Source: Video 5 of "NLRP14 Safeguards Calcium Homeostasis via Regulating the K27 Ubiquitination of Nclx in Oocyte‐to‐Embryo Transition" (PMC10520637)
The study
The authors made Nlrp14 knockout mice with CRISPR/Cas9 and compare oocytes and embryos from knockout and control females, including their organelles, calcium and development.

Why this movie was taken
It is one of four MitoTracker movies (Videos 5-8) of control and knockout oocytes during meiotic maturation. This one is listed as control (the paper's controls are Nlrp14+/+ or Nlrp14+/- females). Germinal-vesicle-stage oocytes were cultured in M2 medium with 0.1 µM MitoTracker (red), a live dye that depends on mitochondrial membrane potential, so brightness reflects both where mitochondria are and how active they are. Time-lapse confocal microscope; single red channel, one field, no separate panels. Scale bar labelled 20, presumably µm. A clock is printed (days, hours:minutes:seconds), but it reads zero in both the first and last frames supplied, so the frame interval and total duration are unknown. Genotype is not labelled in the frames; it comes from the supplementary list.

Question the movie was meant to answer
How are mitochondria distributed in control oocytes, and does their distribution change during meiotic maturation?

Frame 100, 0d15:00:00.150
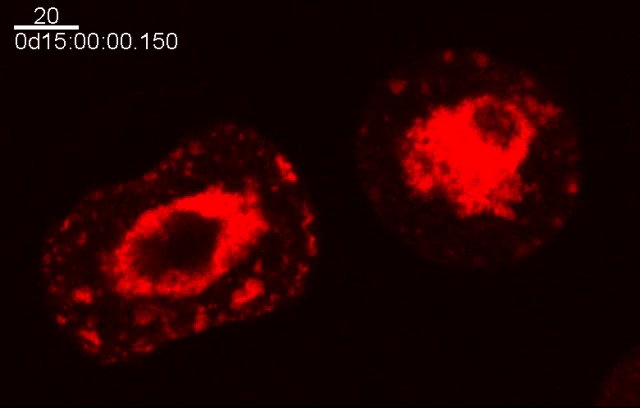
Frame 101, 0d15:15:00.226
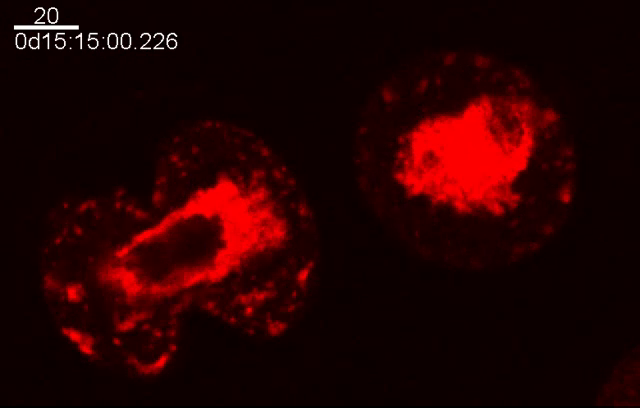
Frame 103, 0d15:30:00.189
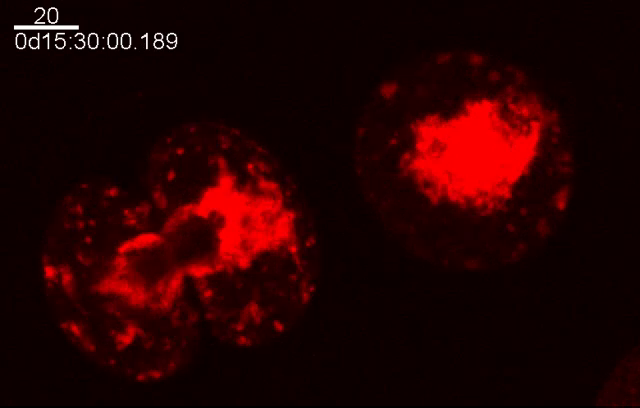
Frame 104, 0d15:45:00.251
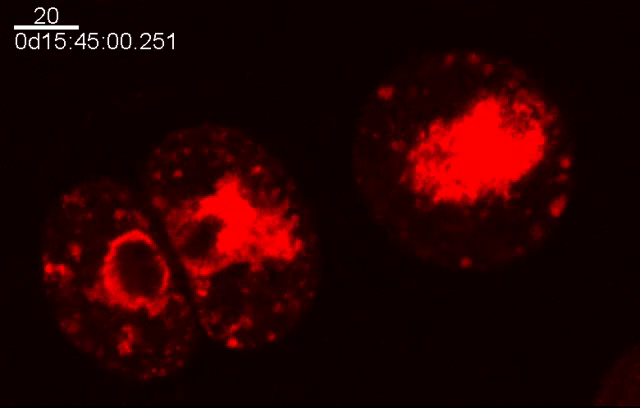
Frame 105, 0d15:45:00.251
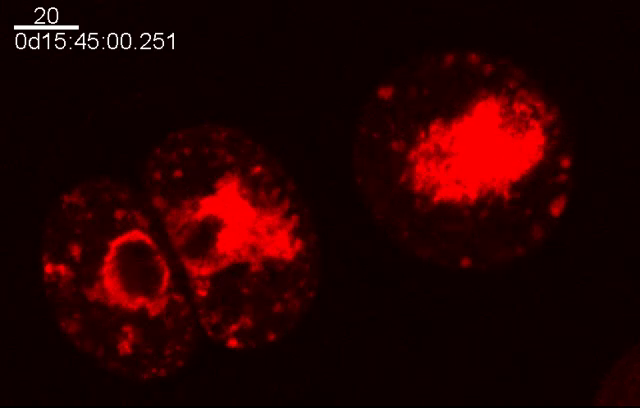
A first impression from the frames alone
Similar cell sizes but strongly unequal mitochondrial inheritance. Seen: before the furrow closes, dense mitochondria mass at one end of the stretched shell (15:00-15:15). After cleavage that daughter holds a large solid mass, while the other keeps mainly a thin shell. The imbalance appears before separation and exceeds the difference in cell profile. Inference: mitochondria may be partitioned by a pole-biased mechanism that does not depend on where the furrow cuts, so organelle asymmetry can persist when size asymmetry is lost. One plane and late saturation limit confidence.

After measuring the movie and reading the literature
Uneven mitochondria in one near-equal egg division
One of the two control mouse egg cells in this movie split into two large cells, and in the single optical slice shown the somewhat larger cell holds far more mitochondrial dye, but a slightly tilted slice could produce much of that difference, so unequal inheritance is not shown.

The test that would decide this, whole-cell mitochondrial volume or mtDNA in both daughters, cannot be run: there is one cell (1 of 2 in the movie), one plane and a potential-dependent dye.

Meiosis I in a mouse oocyte normally places the spindle under the cortex and throws off a tiny polar body; in Video 8 that body's in-plane MitoTracker mean is about eight times below the oocyte's (n = 1). The lower oocyte of Video 5 keeps its mitochondrial shell central (cavity within 5 px of the centre along the later axis) and splits between 15:00 and 15:45 into two large cells.

The first reader's contrast is in the pixels. At 15:45 the upper-right daughter has 2.8 times the dense pixels and 1.85 times the summed signal; scattered signal is equal, and saturation understates the in-plane difference. But the cells are not so similar: the rich one has 1.30 times the profile area, leaving a density difference of 1.42. Bias precedes closure, yet first appears at 15:00 together with the size difference.

Unequal inheritance does not follow. While the rich half gains about 60%, the poor half loses about 5%, and total in-plane signal rises 29% against 2.5% in the neighbour. The gain came mostly from out of plane or from brightening. Planes or spindles do shift here: the neighbour goes from solid to hollow between 14:15 and 14:30. Plain symmetric shells cannot give the contrast, but an elongated shell with thick polar caps, cut 15-20 degrees off axis through equal cells, gives the area ratio, a dense ratio up to 4, and a larger cavity on the rich side. Measured, the cavity is larger on that side at 15:00-15:30, by about 1.6-1.8 times, but mostly on the other side at 15:45, where the measure is unstable. The tilt model is thus favoured at three timepoints and disfavoured at one.

I narrowly prefer slice geometry (45%) to a true bias beyond cell volume (40%). A partition mechanism independent of the furrow is untested.

The paper uses these videos for pre-GVBD distribution; Figs 5, 7 and S3 show no such division. Large polar bodies occur in 11-22% of controls elsewhere, and the nearest opened paper already shows unequal mitochondrial inheritance in symmetric zygote divisions after Drp1 loss. What is left is one unperturbed, near-equal meiotic division worth imaging in three dimensions.

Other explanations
1) True bias of perispindle mitochondria toward the larger daughter, beyond its volume (about 40%). For: equal dispersed signal, one-sided saturation that understates it, L's dense pixels falling about 29%, and the 15:45 cavity pattern. Against: no in-plane conservation, cavity asymmetry at 15:00-15:30, R is also the larger cell, n = 1.
1a) Subset (about 10% overall): a pole-directed mechanism independent of the furrow. Not tested; against it, bias and size difference first appear in the same frame. No spindle, actin or chromosome marker.
2) Brighter rather than more mitochondria (about 10%). For: potential-dependent dye kept in the medium, R gains without matching loss in L. Against: dispersed signal equal, shapes differ.
3) Saturation, segmentation or repeated frames (about 5%). Against: clipping lowers the ratio; it holds at thresholds 80-200.

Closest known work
Nearest opened: PMC12339001, mouse zygotes: Drp1 loss gives unequal mitochondrial and mtDNA inheritance in symmetric divisions; latrunculin gives mitochondrial and size asymmetry that correlate. Same kind of outcome, measured with Z projections and mtDNA; differs in being mitosis and perturbed.
PMC4228054 (opened): Myo19 loss or F-actin disruption drives mitochondria to poles and unequal inheritance in HeLa.
PMC6959240 (opened by keywords): mitochondria encircle the MI spindle; their asymmetry helps spindle symmetry breaking. No near-equal-division inheritance in passages read.
PMC4074394 (opened; DMSO two-cell-like MII oocytes, unmigrated spindle) and PMC3256179 (opened; cAMP, equal MI division): same division geometry; no mitochondrial partition in passages returned.
PMC11095938 (opened): large polar bodies in 11-19% of controls; PMC8962687 (opened): 22% of controls. So a large-polar-body division is ordinary.
Dalton & Carroll 2013 (J Cell Sci): NOT opened, not retrieved; seen only as a reference in a check. From memory, a lead: oocyte-biased mitochondrial inheritance depending on actin and spindle-cortex proximity.
Left as new: one unperturbed near-equal MI division with an in-plane mitochondrial contrast of unknown cause.

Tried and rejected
Symmetric spherical shells as the slice artefact: fail (max 1.01x); the elongated shell with polar caps succeeds (up to 4.0x). My first by-eye claim that the cavity speaks against the tilt model: overturned for 15:00-15:30 when measured, upheld only at 15:45. Saturation and outline threshold as cause: rejected. Pole bias hours before division: rejected, 0.95-1.07 until 14:30. Direct in-plane transfer from L to R: not supported. Videos 6-8 as replicates: none divides near-equally.

